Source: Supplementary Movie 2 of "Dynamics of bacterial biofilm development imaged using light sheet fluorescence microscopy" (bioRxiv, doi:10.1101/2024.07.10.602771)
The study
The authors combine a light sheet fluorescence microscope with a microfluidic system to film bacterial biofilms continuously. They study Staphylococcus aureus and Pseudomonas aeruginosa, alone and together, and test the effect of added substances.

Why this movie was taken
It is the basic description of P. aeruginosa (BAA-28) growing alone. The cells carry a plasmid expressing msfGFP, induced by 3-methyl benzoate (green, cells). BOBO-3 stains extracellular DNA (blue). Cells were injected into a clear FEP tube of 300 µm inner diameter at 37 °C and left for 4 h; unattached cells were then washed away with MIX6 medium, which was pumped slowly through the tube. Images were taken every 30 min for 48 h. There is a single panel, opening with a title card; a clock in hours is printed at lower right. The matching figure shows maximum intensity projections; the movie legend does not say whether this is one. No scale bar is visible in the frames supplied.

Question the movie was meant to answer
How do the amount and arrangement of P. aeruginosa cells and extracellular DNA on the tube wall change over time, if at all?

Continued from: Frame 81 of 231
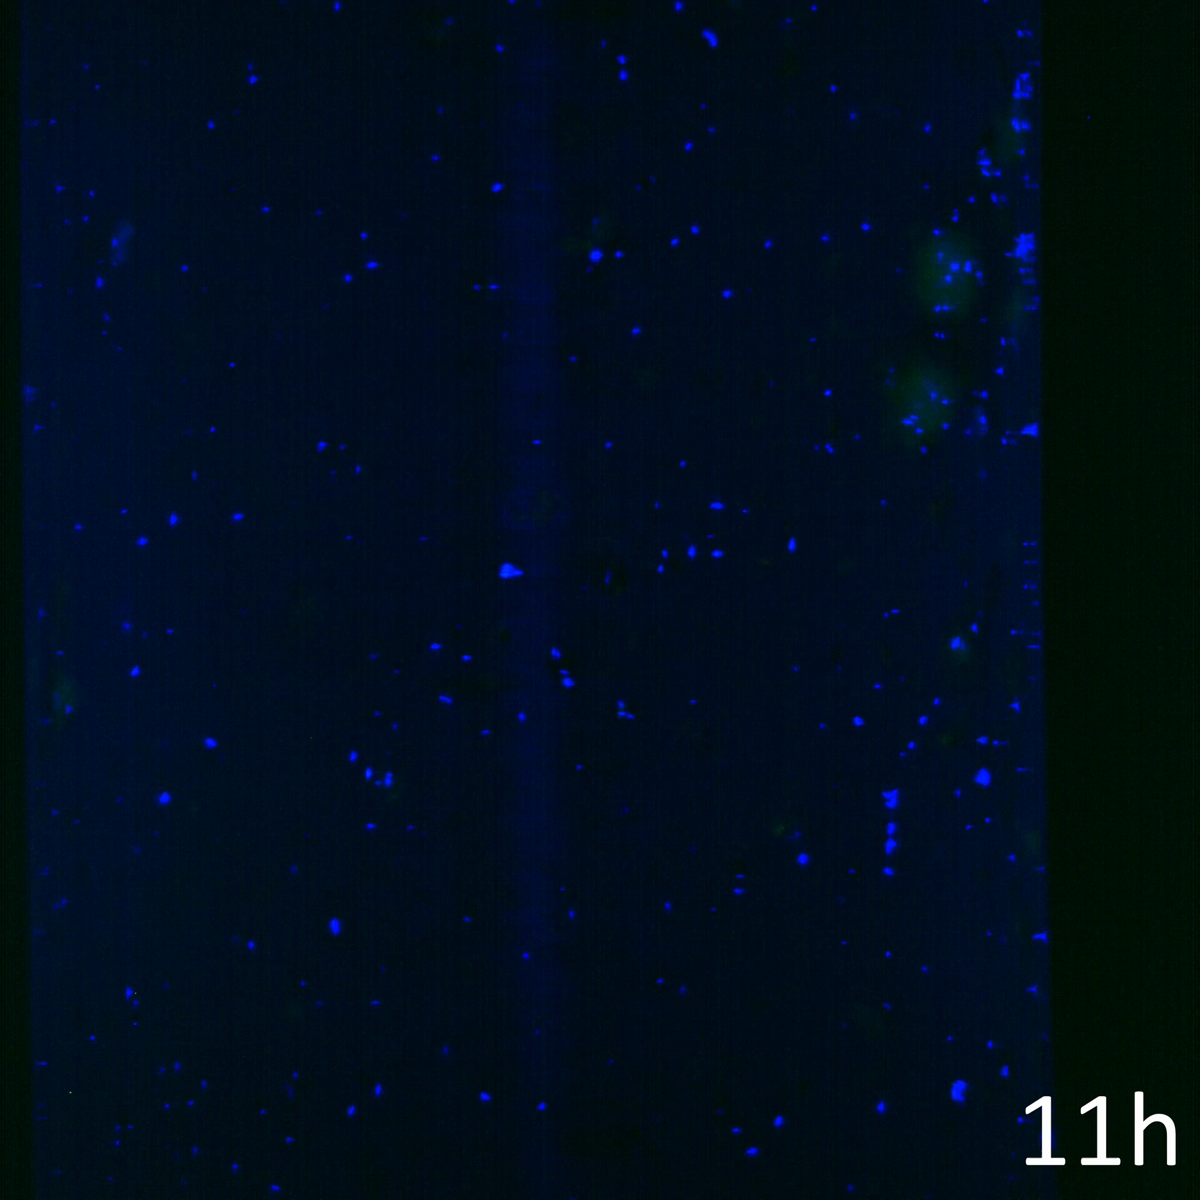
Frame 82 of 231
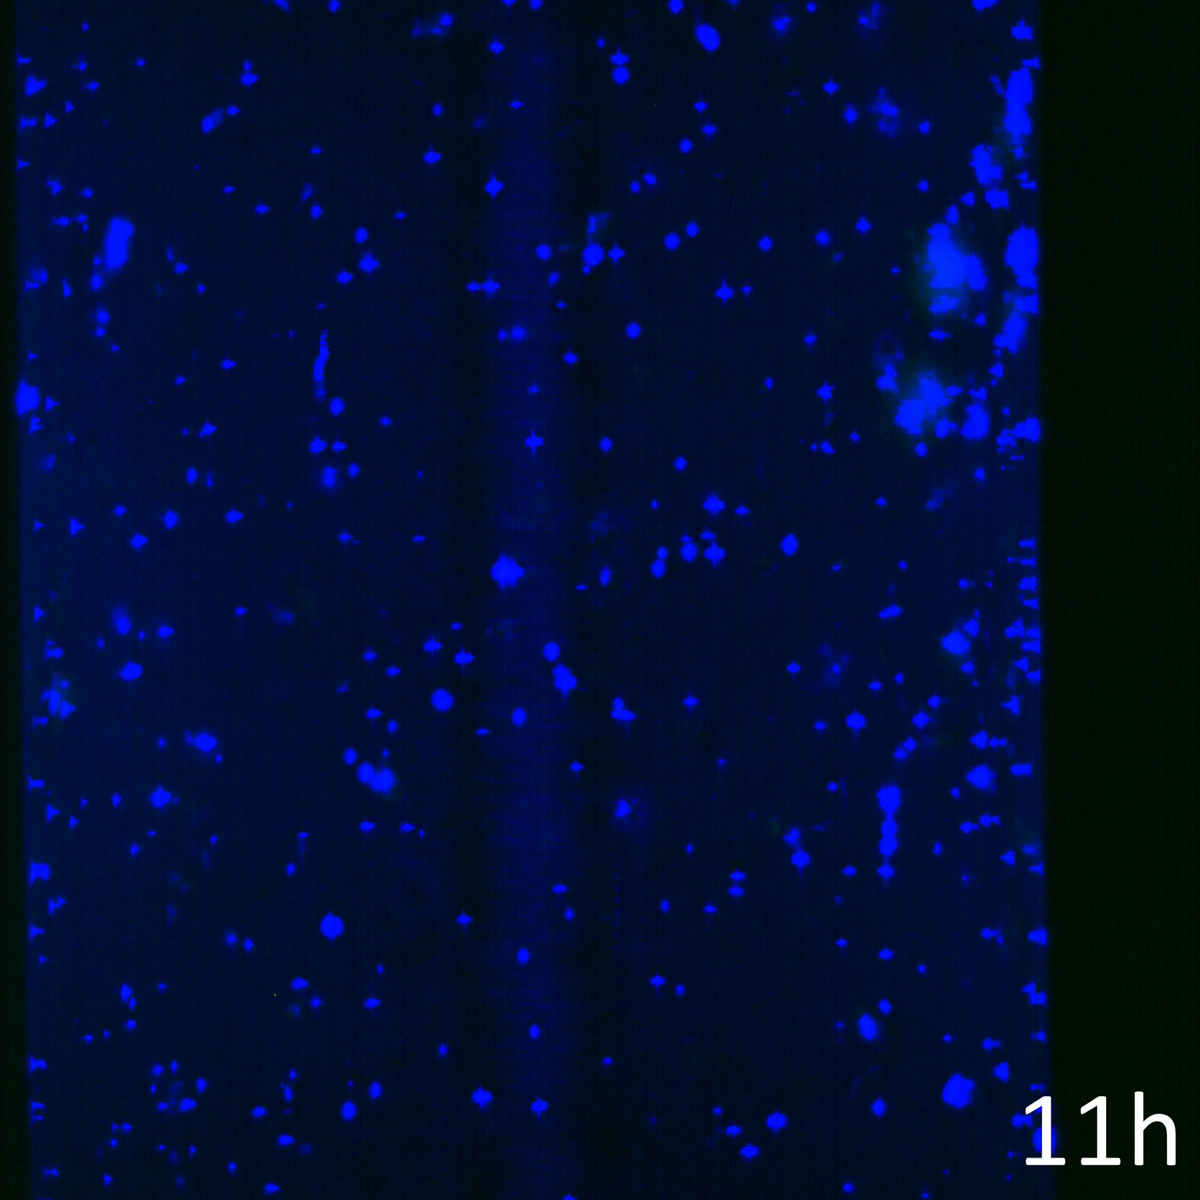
BOBO-3-accessible DNA now appears as broad patches within the two large microcolonies, where only separate specks were detected before. The patches fill the gaps between those specks, while faint msfGFP persists around them and the colonies neither expand nor visibly detach. Dense DNA also appears along the nearby side wall, and the hazy patch near the opposite side becomes compact and bright. Dying cells may have released DNA that the colonies retain, but dye inside clusters of leaky cells could look similar.

Death or lysis alone is an unlikely cause of so sudden a jump. Nearly every old seeding spot also brightens and swells in place, with many faint ones emerging across the wall, so a shared rise in dye supply, exposure or display is probably involved. The clock still reads 11 h, but with imaging every 30 min this could be the half-hour time point. The earlier conclusion that DNA follows colony growth is therefore weakened: weaker DNA may have been present but undetected.

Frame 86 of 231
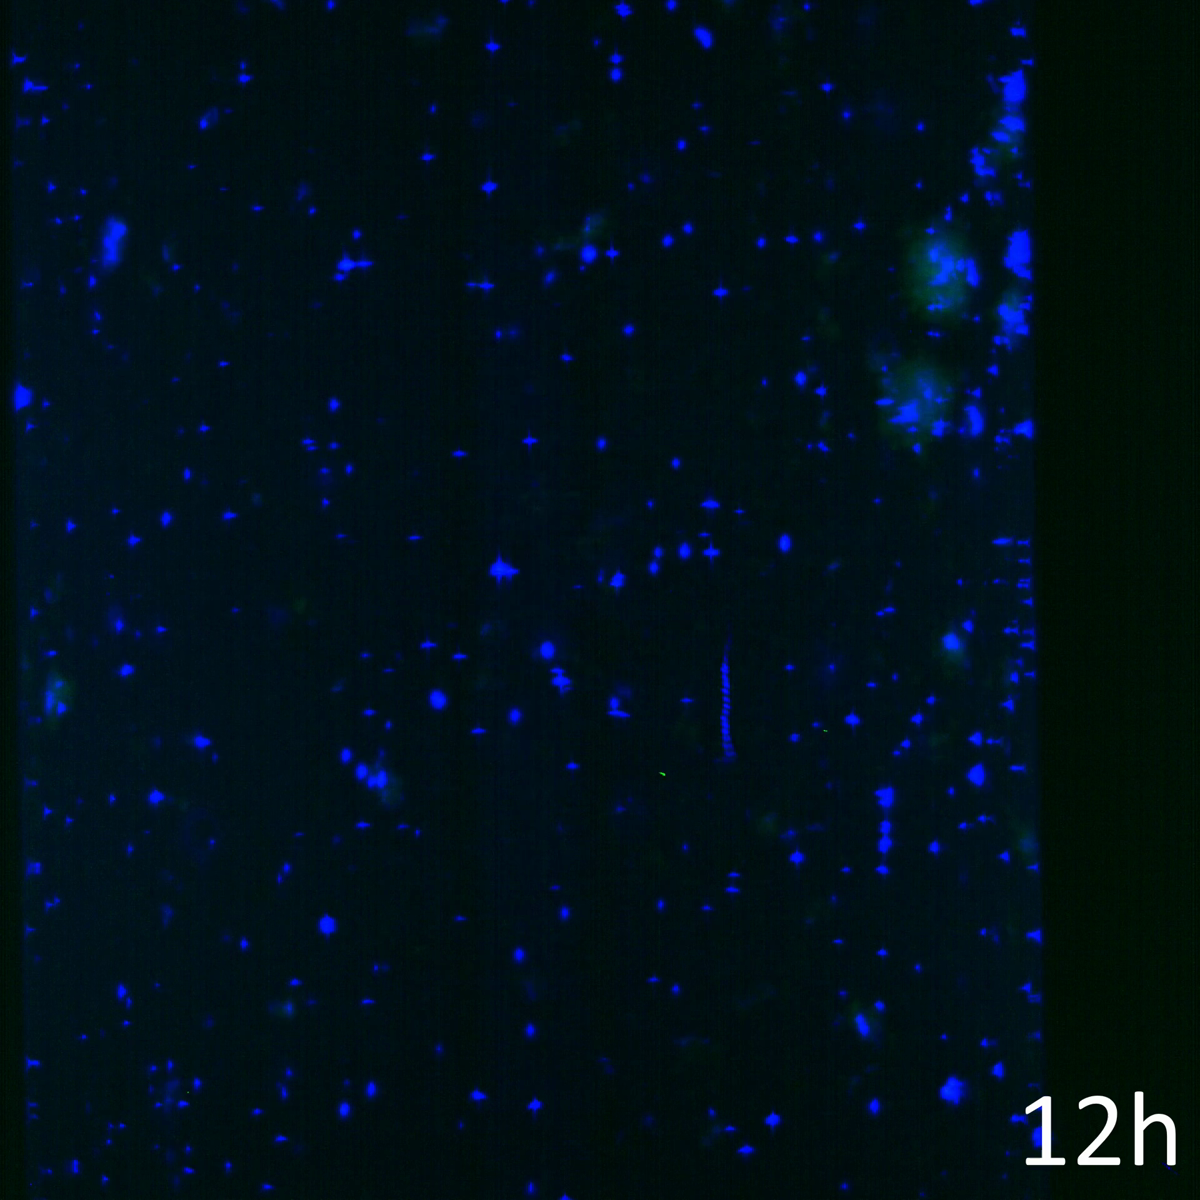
BOBO-3-accessible DNA settles back but stays well above its level before the jump, so the two large microcolonies now hold lasting DNA-rich interiors. Their DNA signal falls by about a third from 11 to 12 h, and the brightest parts resolve again into specks set in a broad, softer haze, yet it remains nearly three times that of the first 11 h image. The lumen falls further, to below its earlier level. Old wall spots dim in place too, but also stay more than twice as bright as before. The highest point at 11 h was therefore probably a passing excess of dye or a detection shift. A lasting change in staining could explain much of what remains, though the slightly larger rise in colonies leaves room for added cell death or retained eDNA there.

Live cells show again as wider, softer msfGFP halos, and the colonies enlarge by about a third to roughly 25 µm without leaving their sites. The halos extend beyond the DNA, consistent with living cells surrounding fewer dead or leaky ones; brighter msfGFP could also make them look larger. Faint msfGFP beside several smaller DNA clusters hints at other slow-growing colonies.

Exchange with the flow continues: a compact DNA-positive spot appears near the colonies and stays, probably captured debris or a dead cell. One axial streak disappears and a beaded one appears elsewhere, probably drifting material.

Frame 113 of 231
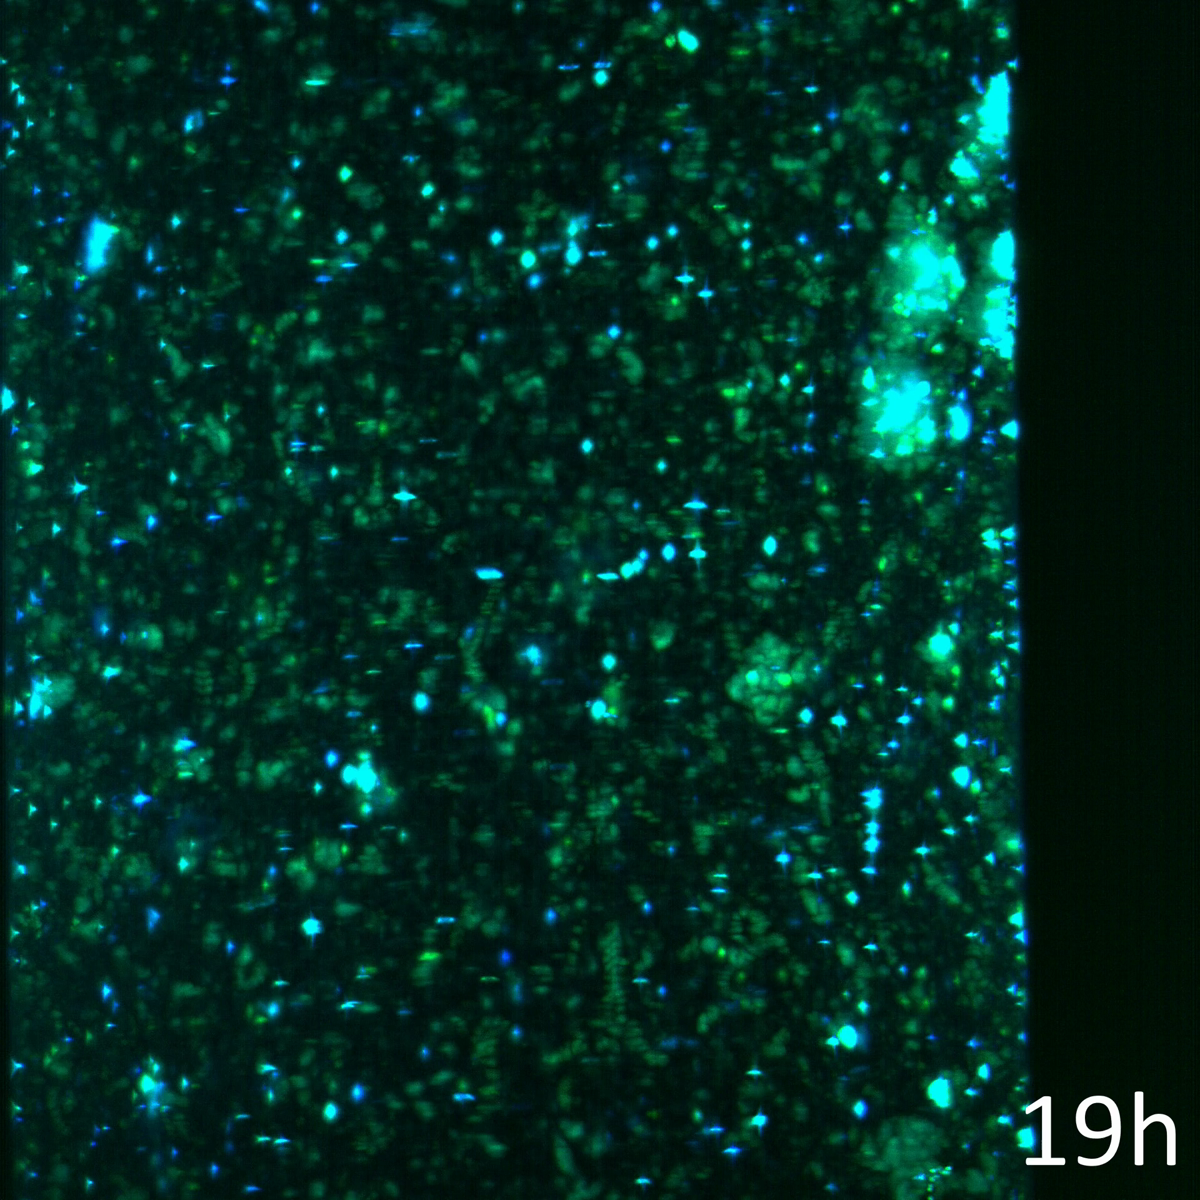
A second, dispersed population of msfGFP-positive bacteria now fills the space around the anchored colonies. Faint single cells or small clumps appear by 13–14 h and become steadily more numerous through 19 h, when they cover about a sixth of the open field. Only about a quarter of the msfGFP spots keep their positions between half-hour images, and some form beaded, curved trails, as expected if they move while successive planes are recorded. They are therefore probably swimming or drifting cells, perhaps shed by colonies here or upstream, though no release is visible.

The two large microcolonies hold their sites, growing from about 25 to 33 µm across by 15 h and then only slightly, so much of their new growth may be leaving. A loose cluster about 25 µm across appears within a half-hour step at 19 h away from them, too quickly for growth from a few cells; it is more likely an arriving aggregate.

The old DNA spots gain msfGFP in place, gradually from 14 h. Their BOBO-3 does not rise meanwhile, so simple bleed-through explains this poorly; live cells may be settling or growing on them, though a gradual shift in detection could add to it. The preprint on this movie proposes that released DNA promotes adhesion. The dispersed cells also become weakly BOBO-3-positive, from leakage, attached DNA or spillover. DNA still forms discrete spots, with no wall-wide eDNA network.

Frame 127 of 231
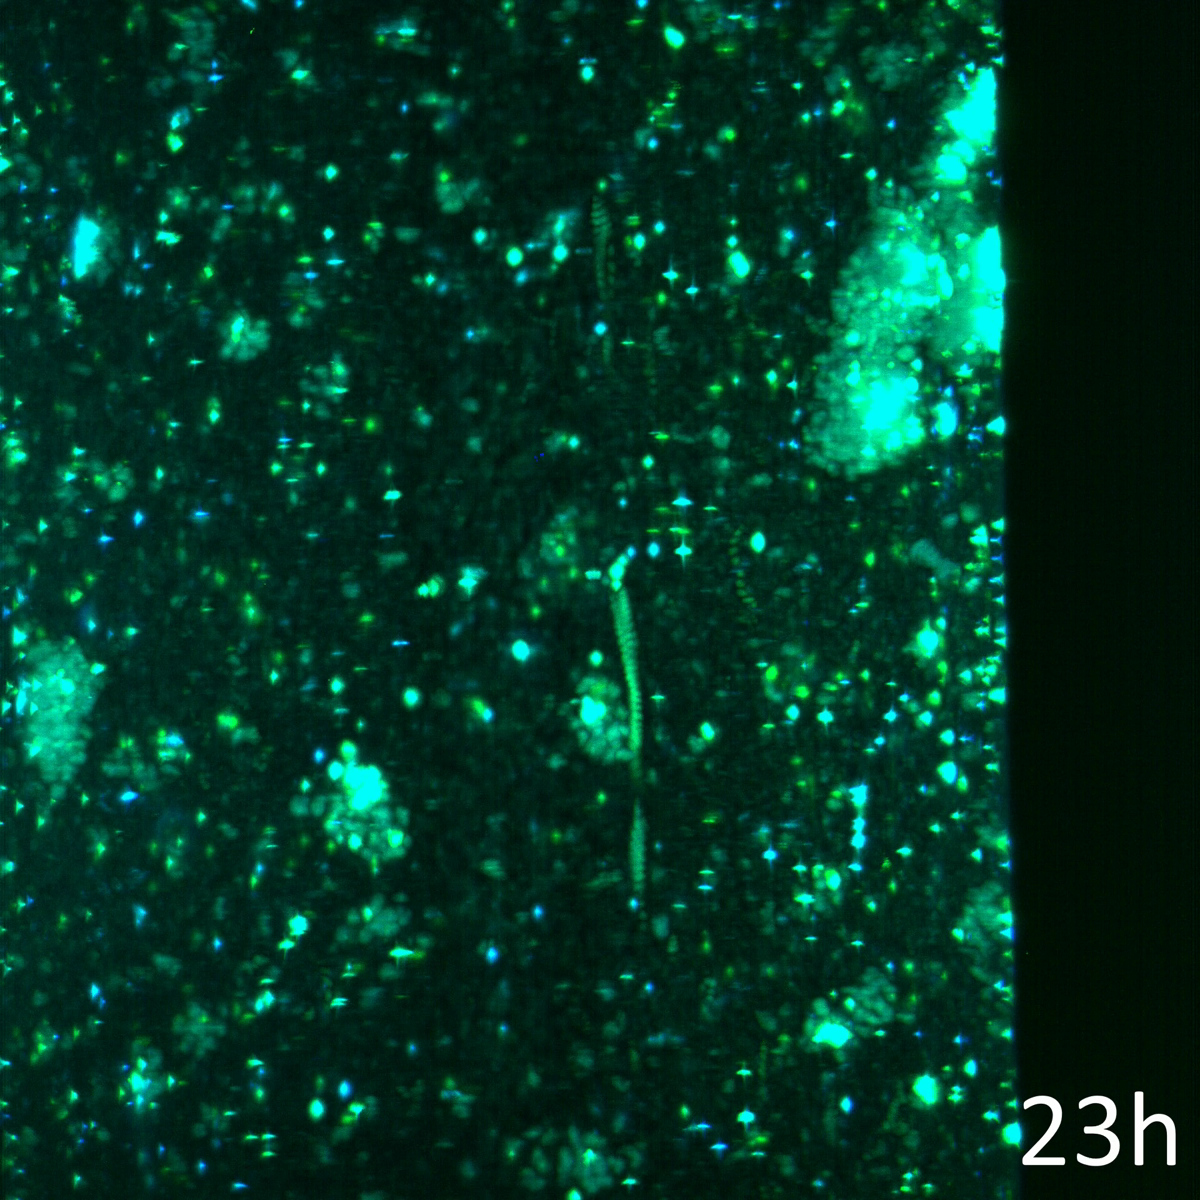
The biofilm is shifting from isolated microcolonies to larger, joining communities. The two main colonies spread toward the lumen from about 21 h, and by 23 h their msfGFP-positive margins meet across the gap between them. A colony on the opposite side enlarges steadily at its own site, and another gains a lobe of granular msfGFP beside its DNA-rich core. Division of retained cells, plus capture from the flow, probably drives this. BOBO-3 and msfGFP still overlap most strongly in the old cores, so the new margins seem to be mainly live cells without dense DNA.

Not every cluster holds: the loose one seen at 19 h is gone by 20 h, which supports a passing aggregate. The dispersed cells peak around 19–20 h, when the fainter ones cover about 16% of the open field; they cover about 10% by 21–22 h and 9% at 23 h, perhaps through recruitment, reduced shedding or washout. A long ribbed msfGFP trail, apparently starting at fixed wall specks, could be a streamer, but its regular ribs better fit a clump drifting while planes were recorded.

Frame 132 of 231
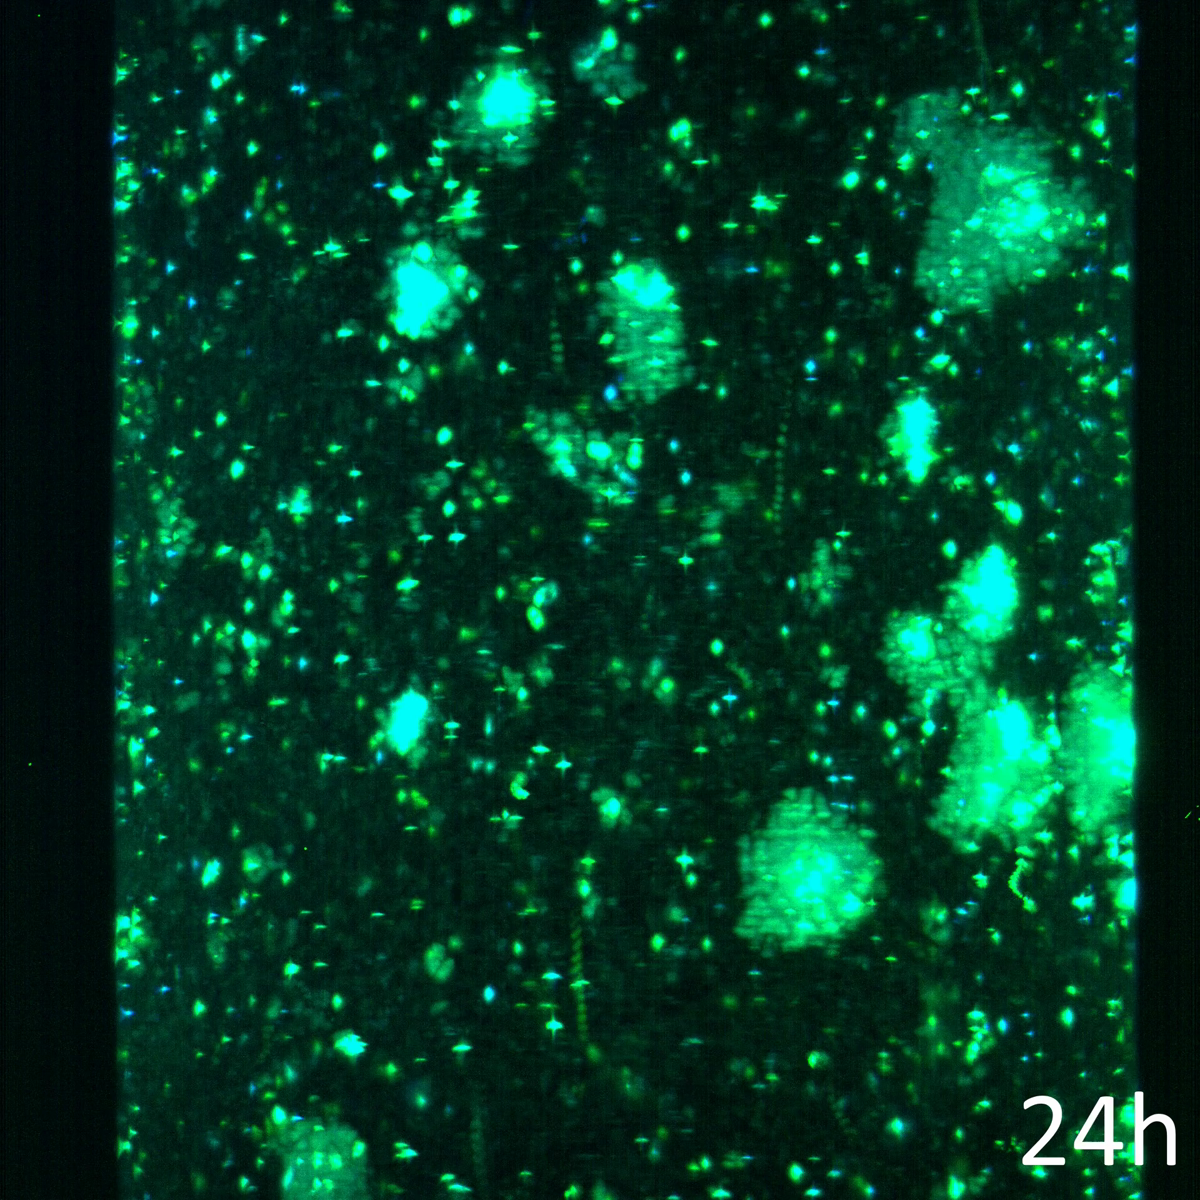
The view has probably moved to another stretch of the tube, or the tube itself has shifted, so the change from 23 to 24 h should not be read as sudden growth or detachment. Both side walls are now visible, and neither the old colonies nor the wall spots map convincingly onto the new ones.

The new arrangement still informs us about the biofilm: roughly ten colonies of very different sizes stand apart on the wall, from about 15 µm to over 50 µm by the tube-bore ruler. Several repeat the earlier architecture, with a compact core strong in both msfGFP and BOBO-3 inside a granular, mainly msfGFP-positive margin, as expected if live cells grow outward around older, DNA-rich cores. Near one side, neighbouring margins touch, supporting merging as a recurring arrangement.

DNA remains in spots and cores, without a connecting network. Beaded trails, one zigzagging beside the clustered colonies, suggest that some cells or clumps still move freely; none is seen leaving a colony.

